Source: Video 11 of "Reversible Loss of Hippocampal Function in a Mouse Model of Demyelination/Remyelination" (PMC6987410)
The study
The authors feed mice the copper chelator cuprizone, which damages oligodendrocytes and causes demyelination, then return them to normal diet. They record hippocampal neurons weekly, before, during and after the diet, by two-photon imaging through an implanted window.

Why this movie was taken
It belongs to the dentate gyrus (DG) recordings. From the text and file order it should show spontaneous activity in DG of a cuprizone-fed mouse (probably mouse 1, male) on day 58, 5 days after 53 days of 0.3% cuprizone ended; its own caption was not available. The mouse is Thy1-jRGECO1a line 8.31, lightly anaesthetised, with no rapamycin. Projection neurons express the red calcium indicator jRGECO1a (shown in grey, brighter when calcium rises with firing); its signal should be much weaker in nuclei than in cytosol. Single field of view, 1100 nm excitation, acquired at 30 Hz. The printed clock runs from 0.20 to 199.73 s. No scale bar is visible.

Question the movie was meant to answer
What spontaneous activity do DG neurons show at this time point, in how many cells and how often?

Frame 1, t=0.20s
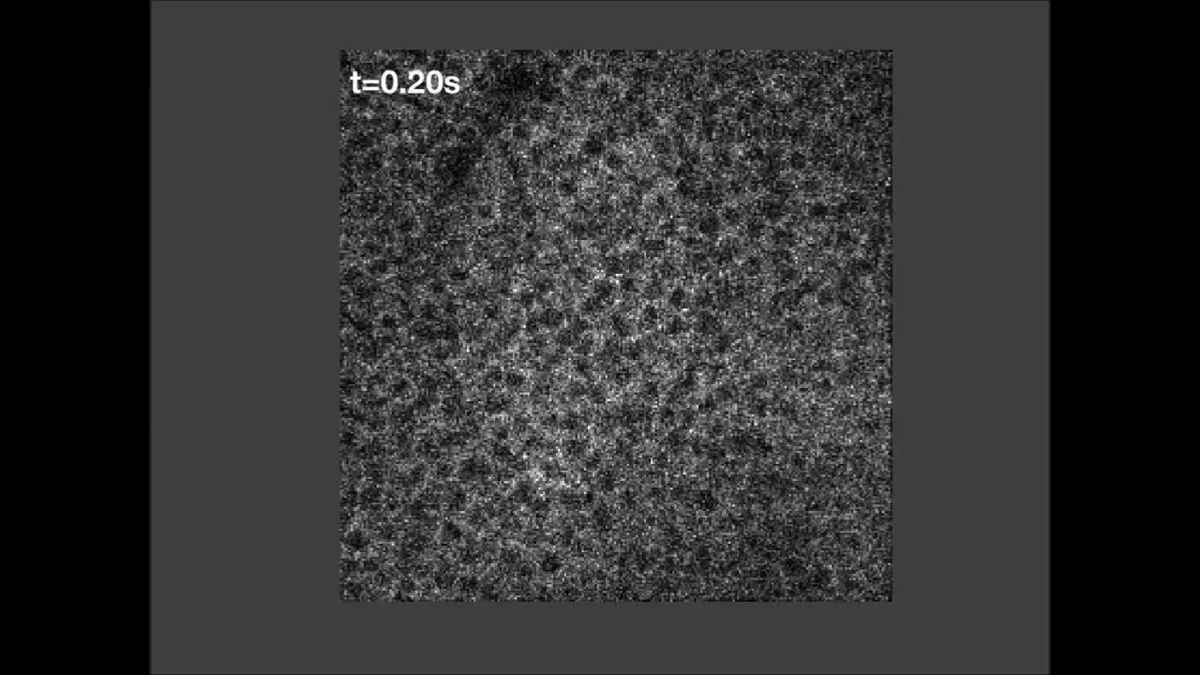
The tissue is most likely the granule cell layer of the dentate gyrus, where small projection neurons sit almost soma to soma. Each granule cell's jRGECO1a fills a thin shell of cytosol around a large, indicator-poor nucleus, so the layer appears as a honeycomb of dark round nuclei in a faintly fluorescent mesh. The darker, elongated gap near one corner is probably a blood vessel, which lacks indicator and shadows what lies beneath.

In other work, granule cells receive entorhinal input through the perforant path but fire rarely, held back by a negative resting potential and strong local inhibition from interneurons; mossy cells both excite them and recruit that inhibition. When one does spike, voltage-gated channels admit calcium, and jRGECO1a should brighten the soma quickly, then fade over roughly a second. The recording asks whether this sparse regime holds five days after cuprizone ends, when oligodendrocyte loss may have altered axonal conduction and the excitation–inhibition balance.

At this moment the population looks near rest: no soma stands out as a filled bright ring, and the mesh carries only baseline signal. The brighter central zone probably reflects uneven expression or depth, since one noisy frame cannot separate it from activity, and weak single-spike transients could go unseen.

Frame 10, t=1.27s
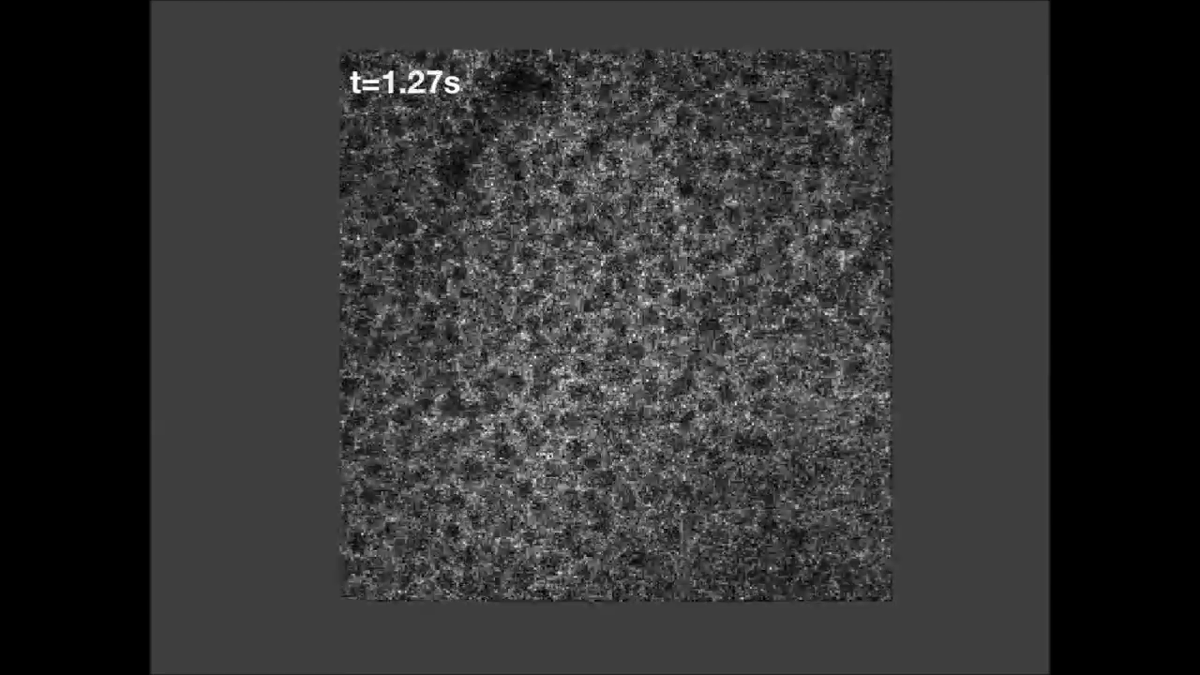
One granule cell, or a process beside it, begins a calcium rise at the end of this second, while the rest of the layer stays close to rest. The site lies far from the presumed vessel, near the opposite corner: it sits at baseline at 0.87 s and reaches about twice its resting brightness at 1.27 s, well outside the fluctuations of the quiet layer. A jump this fast suits a spike or short burst opening voltage-gated channels. It is too compact to show a perinuclear ring, so soma and dendrite cannot be told apart, and its decay is not yet seen. A weaker patch farther along the same side is only marginal.

A small bright cluster at the start is gone by 0.47 s, so it was noise or at most the tail of a weak transient. Elsewhere the indicator-poor nuclei stay dark within the same faint cytosolic mesh. The brighter central zone also persists, which favours uneven expression or depth over firing.

One clear event in a second, among roughly 340 visible nuclei, fits sparse granule cell firing, probably reinforced by light anaesthesia, but says nothing yet about a cuprizone effect.

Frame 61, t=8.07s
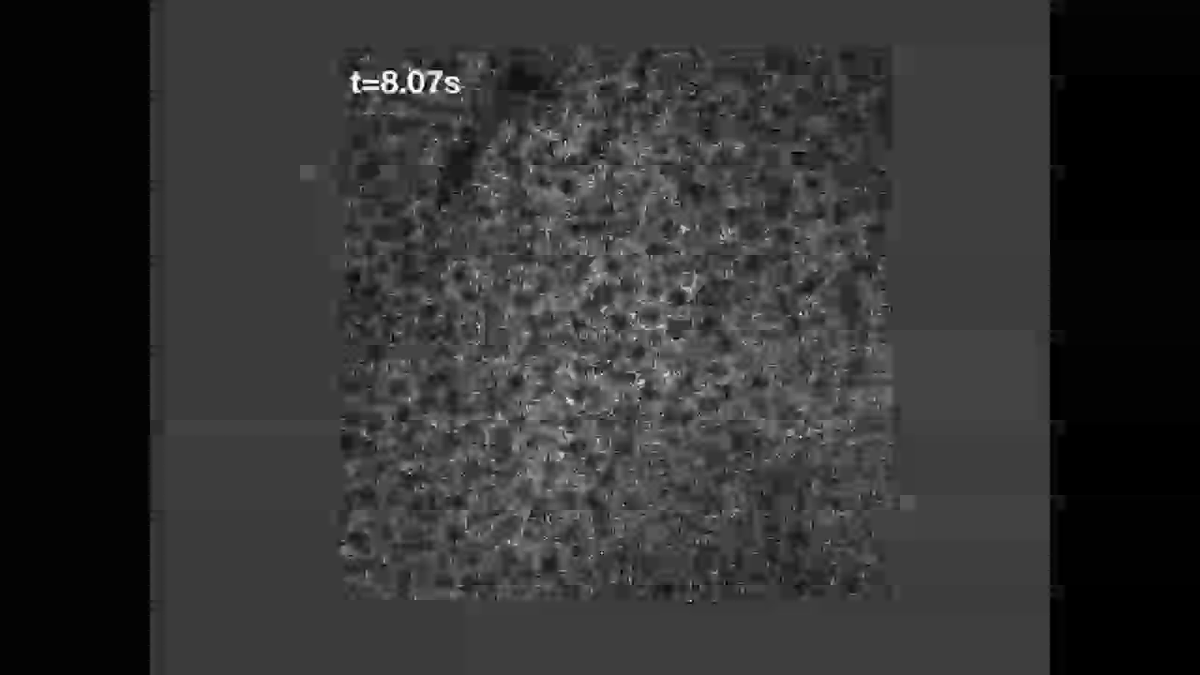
A granule cell well below the presumed vessel, on the vessel side, gives the main response of these seven seconds, while the rest of the layer stays mostly quiet. Its soma-sized patch brightens at 5.67 s, reaches about twice baseline at 6.07 s with a slightly dimmer centre, and falls by more than half at 6.47 s. That course suits a short burst, in which calcium enters through voltage-gated channels and is then pumped out and buffered; the uneven patch fits a perinuclear shell cut by the focal plane.

The site that rose at 1.27 s fades step by step through 1.67 and 2.07 s and is near baseline by 2.47 s. A gradual fall over about a second marks it as a real calcium transient rather than a flicker.

Small spots in the central layer at 2.47 s and farther from the vessel at 4.47 s are close to the noise and stay candidates only. The scattered timing gives no sign of a synchronous, population-wide discharge, which probably means local inhibition still holds. The blurred nuclei at 8.07 s reflect compression, not calcium entering them.

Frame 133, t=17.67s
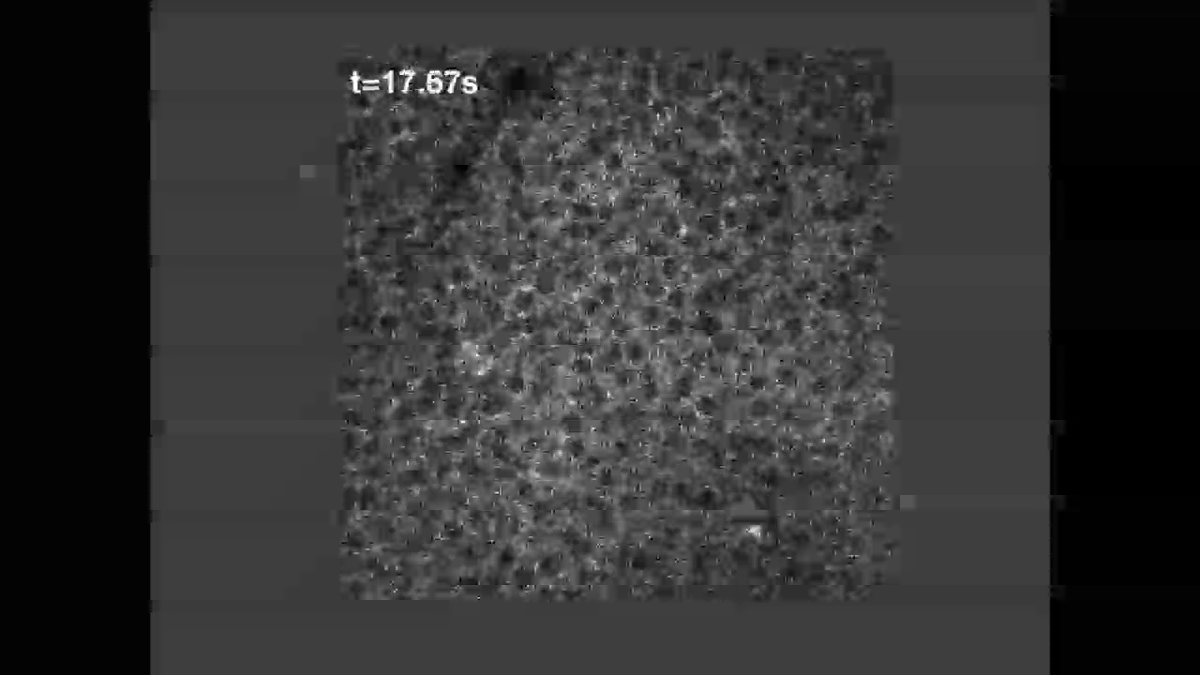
Three granule cell sites near the lower end of the presumed vessel fire one after another, and scattered single sites follow. At 8.47 s a crescent, probably part of one soma's cytosol, lights up just beside the vessel's lower end. A compact site across the vessel rises at 8.87 s, peaks at 9.27 s at about twice baseline and is gone by 10.07 s. At 9.67 s, about two soma widths below that site, a partial bright ring surrounds a dark nucleus, the pattern expected when spikes raise cytosolic calcium. The sites do not overlap, so they are probably separate cells, and each clears within about a second.

Brief compact responses follow at 11.27, 13.67 and 16.87 s, in different parts of the layer. At 17.67 s three distant sites stand out together: a soma-sized patch on the vessel side, a compact and much brighter spot toward the opposite corner, and a smaller one in the upper layer away from the vessel. Their decay is not yet seen. They could share entorhinal or mossy cell input, but over this stretch the layer gives more than one clear transient per second, so some overlap is expected by chance. Most cells stay dim, so inhibition probably limits recruitment.

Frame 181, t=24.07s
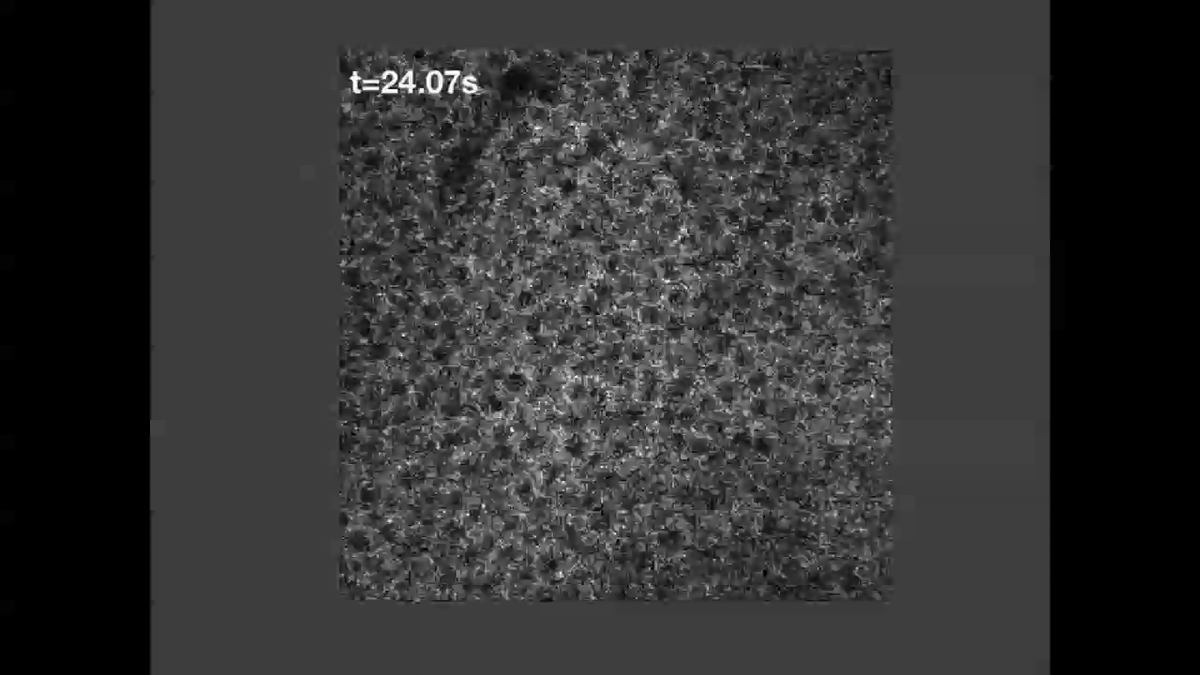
Single granule cells keep firing in turn, and one now shows its perinuclear shell. The bright compact site of 17.67 s sits at 18.07 s on the rim of a complete ring, so the signal is that cell's cytosol around an indicator-poor nucleus. It is still near half strength at 18.47 s and gone by 19.27 s. Its distant partner on the vessel side fades over the same second.

At 18.87 s a faint ring appears for one view in the central layer. The compact site that brightens about two soma widths away at 19.67 s is a different cell or process; it stays up until 20.47 s and is lost by about 22 s, longer than most, as repeated spikes would produce. Two stronger transients follow: near the lower part of the vessel-side edge at 20.47 s, and low in the central layer at 21.67 s. Each rises within 0.4 s and fades within about a second.

A tiny speck in the upper centre stays fixed throughout. It is probably a lysosomal or autofluorescent deposit; jRGECO1a gathers in lysosomes in these mice (PMC6181368). By 24.07 s no cell stands out, so activity remains sparse and unsynchronised.

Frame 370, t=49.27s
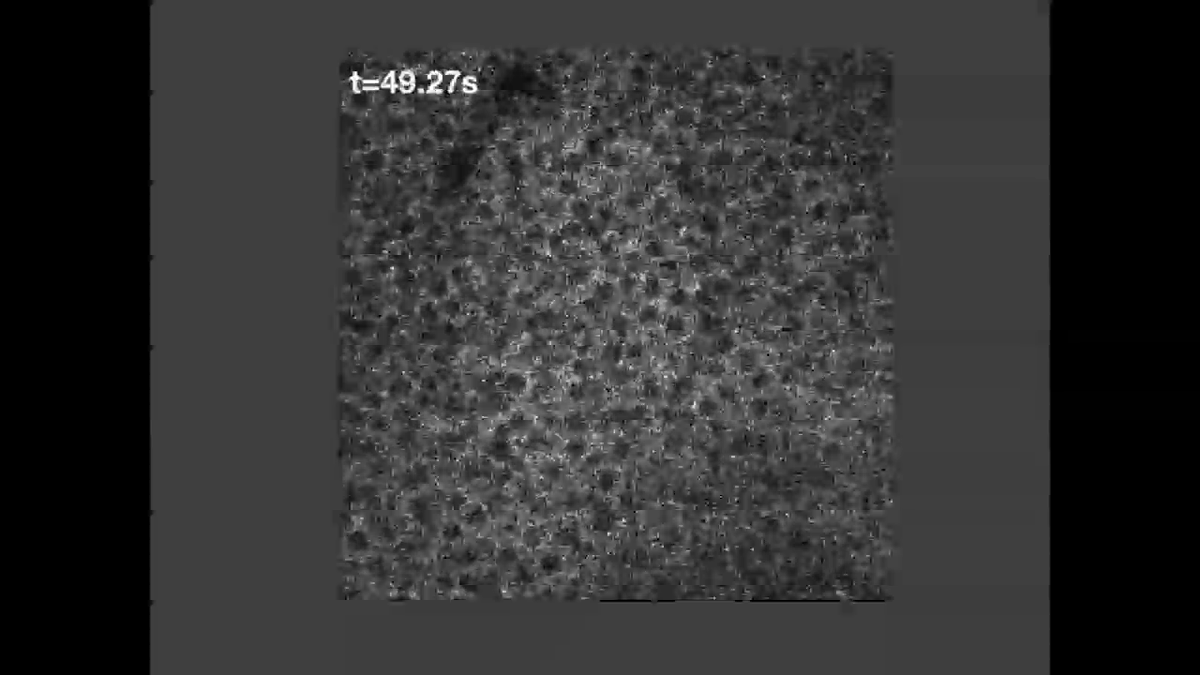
Granule cells, or their processes, fire briefly and singly at just under one clear event per second, scattered over the layer. The strongest is a soma-sized patch near the edge of the field on the vessel side at 36.47–36.87 s, which reaches more than twice its resting brightness; lasting over two views, it probably reflects several spikes. Shorter responses appear at 24.47, 27.67, 33.67 and 38.47 s, and two neighbouring sites in the upper layer light up together at 40.07 s.

At 40.87 s a compact, slightly elongated spot in the upper central layer brightens, a smaller one more than two soma widths away is also raised, and weak patches lower down are marginal. The main spot climbs from 40.47 s and decays smoothly to baseline by about 42.5 s. Its shape would fit a dendrite or the edge of a soma. Two more sites follow at 43.27 s.

The overlaps at 40.07 and 40.87 s could come from shared entorhinal or mossy cell input, but independent cells firing at this overall rate would also coincide now and then. Most neighbours stay dim, and by 49.27 s the layer is near rest.

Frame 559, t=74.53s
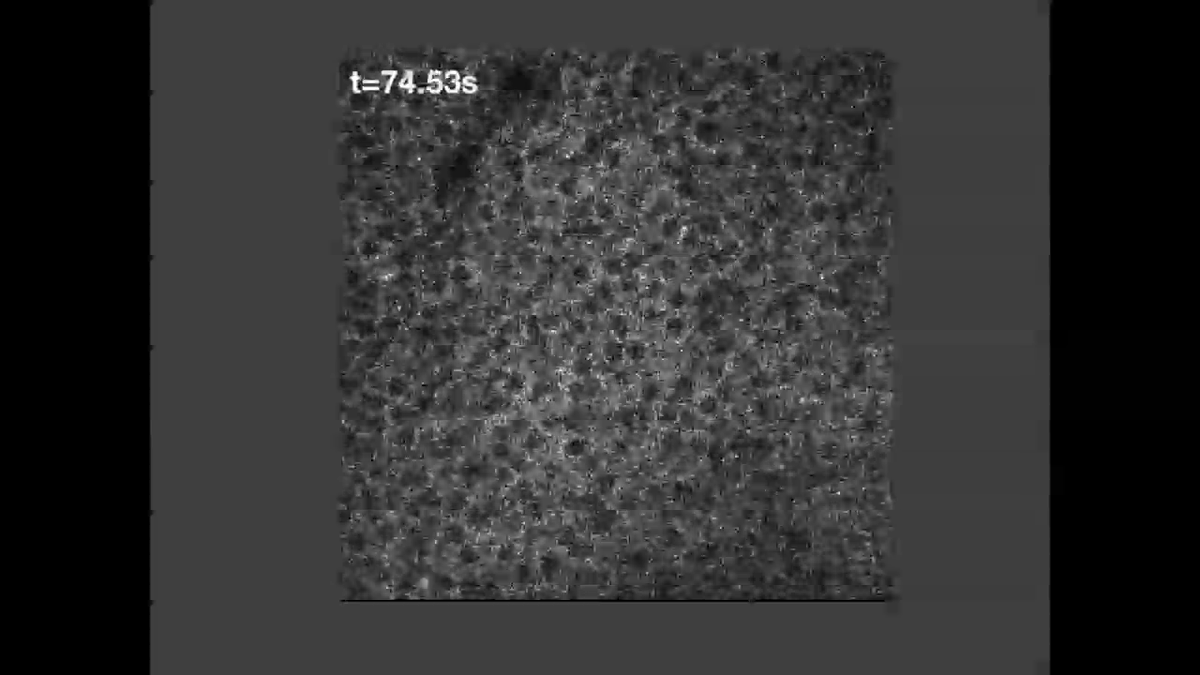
Granule cells keep firing briefly at about one clear transient per second, and some now show complete somatic responses. At 52.87 s one soma below the presumed vessel forms a bright ring around its dark nucleus while a second site about three soma widths away brightens with it. Further transients come from the upper layer at 54.53 s and from the vessel side at 56.9, 58.9, 62.13 and 63.73 s; the last is a partial ring. A narrow site near the vessel-side edge brightens at 64.93 s and again, or still, at 66.13 s.

The strongest response so far comes at 67.33 s, well below the vessel on that side. One soma-sized ring, brightest on one flank, jumps to more than twice baseline within 0.4 s and fades over about 1.5 s, as a burst loading much calcium into the perinuclear cytosol should. Two smaller upper sites share that view.

The weaker spot at 74.53 s lies just beside the narrow 66.13 s site but does not cover it, so it is probably a neighbour or another part of the same cell. With the layer this active, paired sites need not share input, and the dim cells between them still fit strong inhibition.

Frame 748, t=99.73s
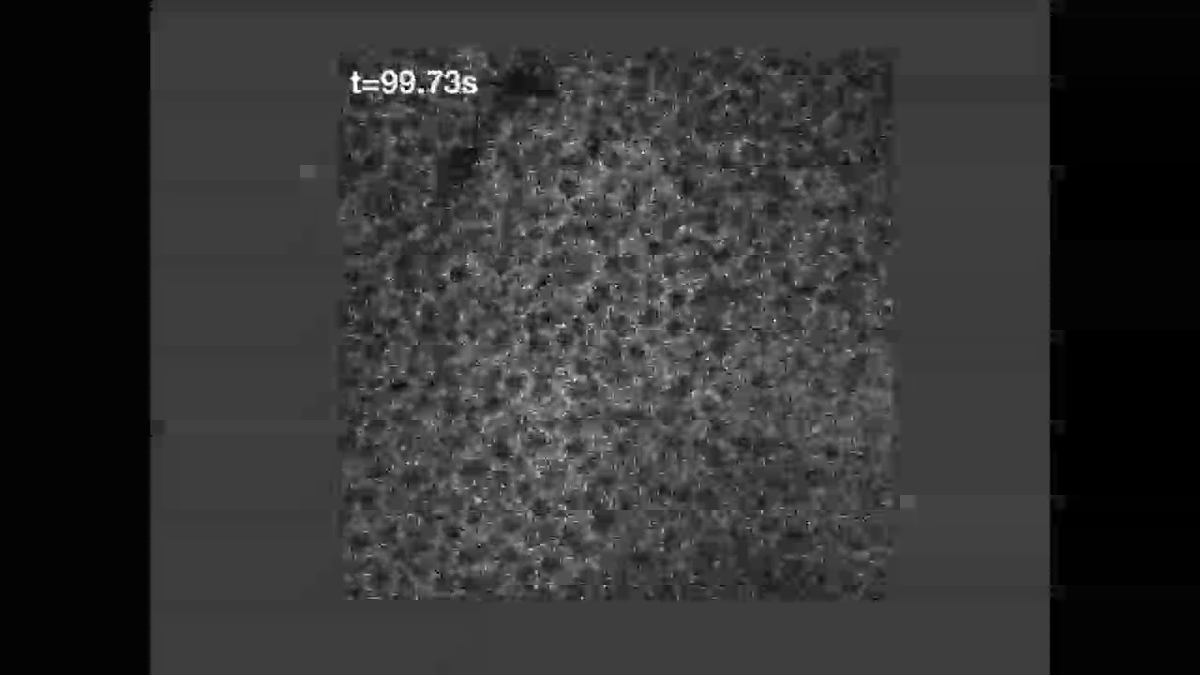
Granule cells, or their processes, fire about once per second somewhere in the layer, and several are briefly active together. At 78.93 s a site on the side away from the vessel and another below the vessel brighten, with two weaker sites farther across; the two stronger persist at 79.33 s. Shared entorhinal or mossy cell drive could do this, but at this rate independent cells will also coincide, so the group is weak evidence for it.

Single cells then carry on. At 80.13 s, near the vessel-side edge, one soma forms a complete bright ring around its dark nucleus, so calcium has risen all round the thin cytosol. Strong compact responses follow below the vessel at 84.13 s, low on the vessel-side edge at 88.93 s, and beside the ring cell at 93.33 s, where the signal was already half-raised for nearly a second, as repeated spikes would produce. Others appear at 94.13, 96.93 and 98.13 s.

The small 95.73 s site lies next to that 93.33 s response, about two soma widths from the 74.53 s spot, so it is not the earlier cell firing again. Sites far apart flash while neighbours stay dim, which argues against local spread. By 99.73 s the layer is near rest.

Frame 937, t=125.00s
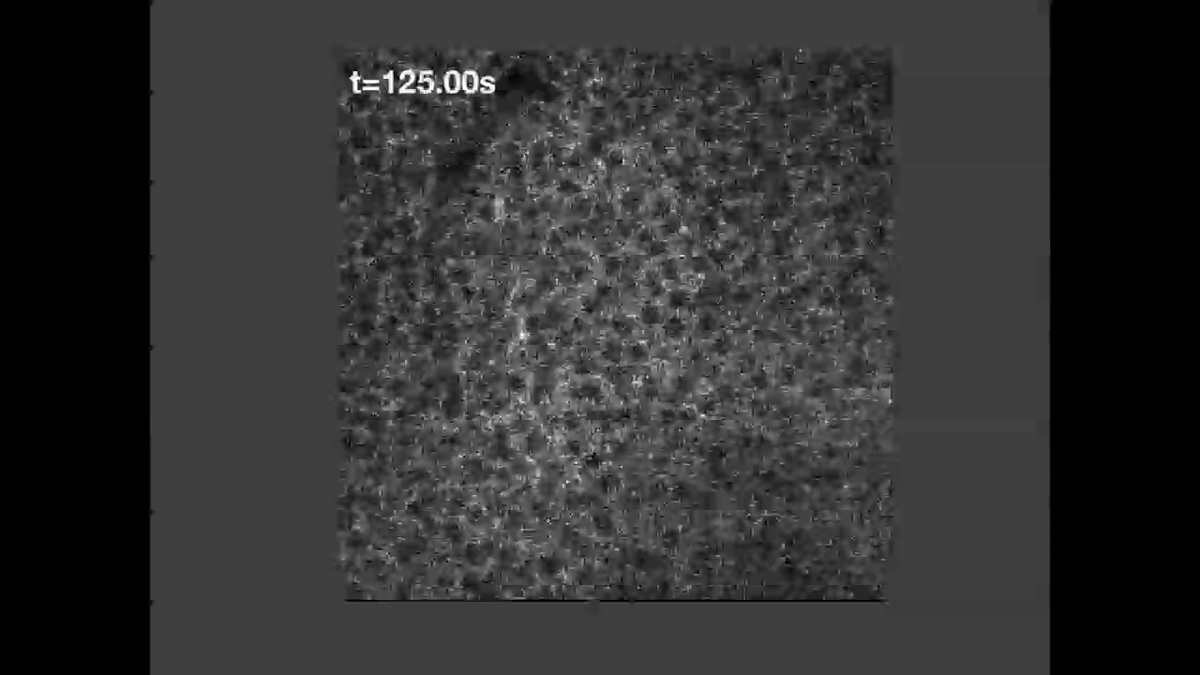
Granule cells fire more slowly here, at about one clear transient every two seconds, but the layer is not silent between the brightest events. At 103.33 s a compact site near the vessel-side edge nearly doubles in brightness; it lies at the same place as the 74.53 s spot, so the same cell or process probably fires again. A loose cluster in the central layer at 103.73 s is too weak to call. At about 109 s up to five scattered sites are raised within a second, then single or paired sites follow at 112.6, 114.2 and 117.0 s.

A compact, elongated site in the central layer rises at 119.8 s and then declines slowly, still visible at 120.60 s and near baseline by about 121.8 s. This is longer than most transients here, so a train of spikes is more likely than a single one. Three well-separated sites on or toward the vessel side and at the lower edge follow between 122.6 and 123.8 s.

At 125.00 s two weaker, narrow sites light up, one just below the vessel and one farther down. They could be processes or slices of somatic rim, and their decay is not yet seen. Most cells remain dim, so recruitment is still sparse.

